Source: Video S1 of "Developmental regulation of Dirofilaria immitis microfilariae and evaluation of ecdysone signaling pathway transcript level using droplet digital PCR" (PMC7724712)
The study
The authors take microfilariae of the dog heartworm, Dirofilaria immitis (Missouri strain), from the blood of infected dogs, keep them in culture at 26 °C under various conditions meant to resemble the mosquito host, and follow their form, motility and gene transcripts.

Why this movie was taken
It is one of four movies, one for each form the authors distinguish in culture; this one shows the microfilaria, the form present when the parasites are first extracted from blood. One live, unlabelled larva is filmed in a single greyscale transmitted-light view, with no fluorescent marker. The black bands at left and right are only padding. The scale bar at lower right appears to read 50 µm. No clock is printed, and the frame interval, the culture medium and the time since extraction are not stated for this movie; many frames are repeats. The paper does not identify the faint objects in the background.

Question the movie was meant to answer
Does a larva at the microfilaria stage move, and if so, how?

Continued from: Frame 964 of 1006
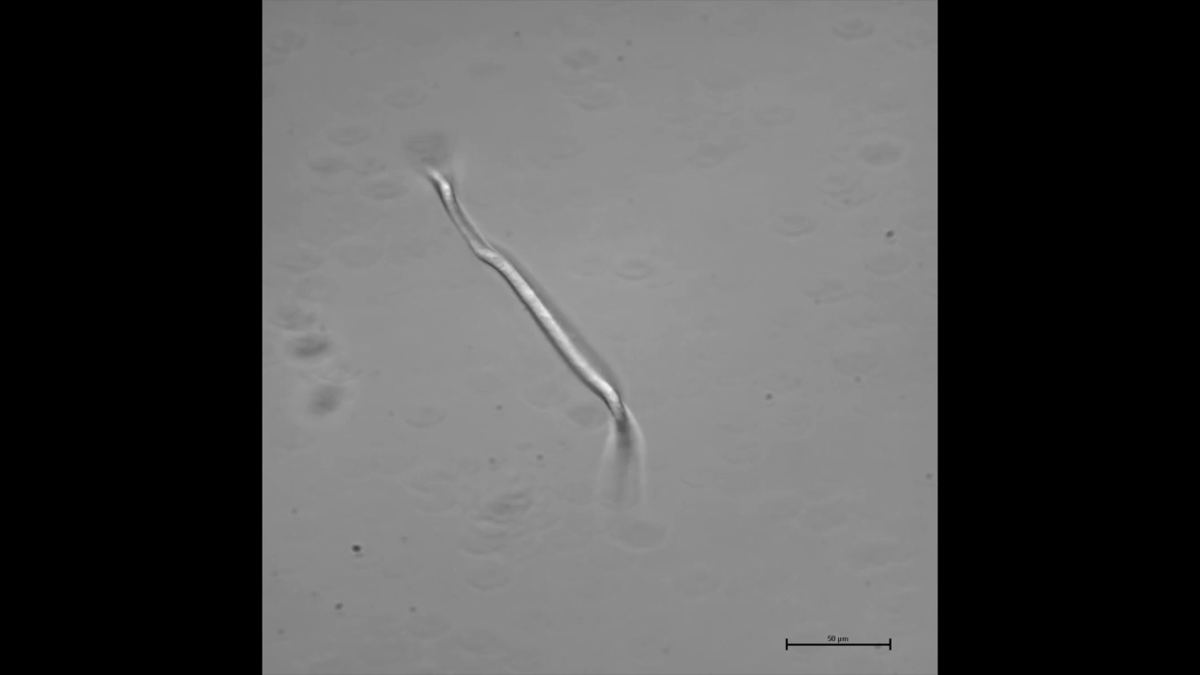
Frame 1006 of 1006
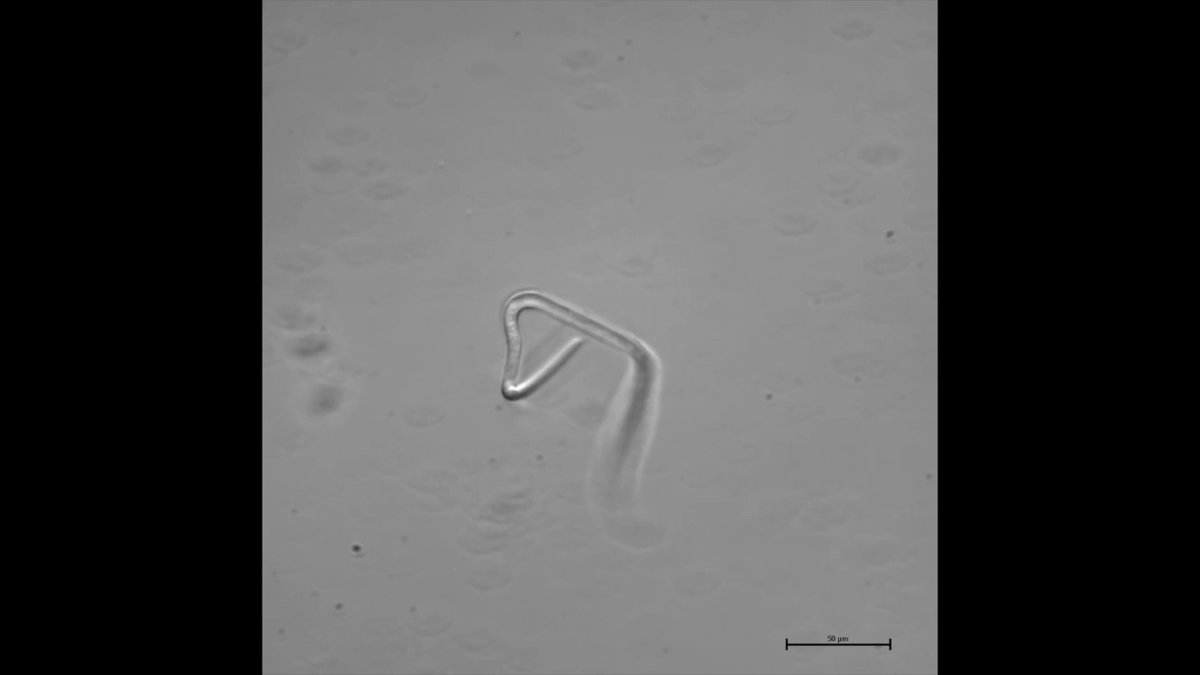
The larva ends the movie by curling its free half, with little sign that the bends travel. An arch first deepens in place about 60 µm behind the free tip. The tip then leaves focus and an opposite curve briefly appears. The outermost limb then comes back into view on the other side, leaving the body folded into three same-sense turns. Muscle on one side is probably shortening along much of the body, but the last turn probably owes its sense partly to this swing through the line of sight.

The turn nearest the hold shifts from about 60 to 87 µm from it, but the next turn stays about 65 µm farther along. A held limb tilting into view explains this as well as outward spread does. Reach falls from about 210 to 100 µm.

When a slender held end briefly comes into focus, the faint oval is still visible beside it, unchanged, as expected for a separate object.

Overall, this microfilaria moves vigorously by flexible thrashing, often with bends that travel along the body, toward the free end in some strokes and toward the hold in others. It makes no net progress while held, and its head remains unidentified.

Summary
The larva moves by contracting wall muscle that runs lengthwise. In nematodes generally, muscle shortens on one side while the other relaxes, and a pressurised cuticle helps the body bend and recoil. No clock is printed, so times are frame numbers.

From frame 1 to the end the larva repeatedly bent and straightened while one end stayed beside a stationary object. Its bends often travelled along the body, and their direction changed. Up to about frame 253 they ran from the held end toward the free tip, most clearly in frames 29–53 and 149–253. From about frame 269 they mostly ran from the free tip toward the hold, as in 347–457, 509–611, 637–661, 700–745 and 923–953. A bend in frames 773–793 ran outward again. A slower stroke near 619–637 deepened and relaxed curves almost in place. Strong thrashing continued to the end, and frame 1006 shows a three-turn fold. Reach rose and fell between about 100 and 250 µm through folding and tilting, without net travel. The larva showed no sustained loss of motility.

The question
Yes, this microfilaria moves actively. It thrashes by flexible, three-dimensional bending, with side-to-side swings, hairpins, coils and near-complete straightening. The background stays put while body shape changes, so muscle, not drift, drives this. Frames 1, 253, 637, 745 and 1006 show the range of postures around the same held region.

The movie answers clearly whether this larva moves, and shows that it uses bends travelling in both directions as well as curves that grow and relax in place. Tilt and defocus limit exact distances. It cannot show whether a free larva would swim forward, how fast it beats, or whether every microfilaria behaves this way. A slender end, probably of a second larva, also moves briefly at the field edge near frames 350, 780 and 827.

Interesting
1. One end stays in place throughout. A thin strand runs from it toward the faint oval when that region is in focus. The oval keeps its place and outline and resembles its neighbours, so it is probably a separate object. The strand could be a slender tail tip or an adhesive thread. I am fairly sure of the anchoring and unsure of its cause. Focus stacks and non-stick-coated chambers would test this.

2. Bends run from the hold outward early, then mostly from the free tip toward the hold. The larva may switch between reverse and forward programmes, as C. elegans does, or the hold may bias where waves begin. Confidence in both directions is high, but in the cause low. A slender tail at the hold would make the later waves forward ones, but the head is not identified. Fast imaging with a nuclear stain to identify the head, before and after release, would separate these.

3. The free half often changes side while the held half stays gently curved, and limbs leave focus in opposite directions. In frames 899–917 a limb seems to swing through the line of sight to the other side. Three-dimensional bending is therefore likely, and some apparent side-switching needs no change in which muscle contracts. Fast volumetric tracking of curvature and body roll, with and without drugs acting on cholinergic or GABA signalling, would test it.

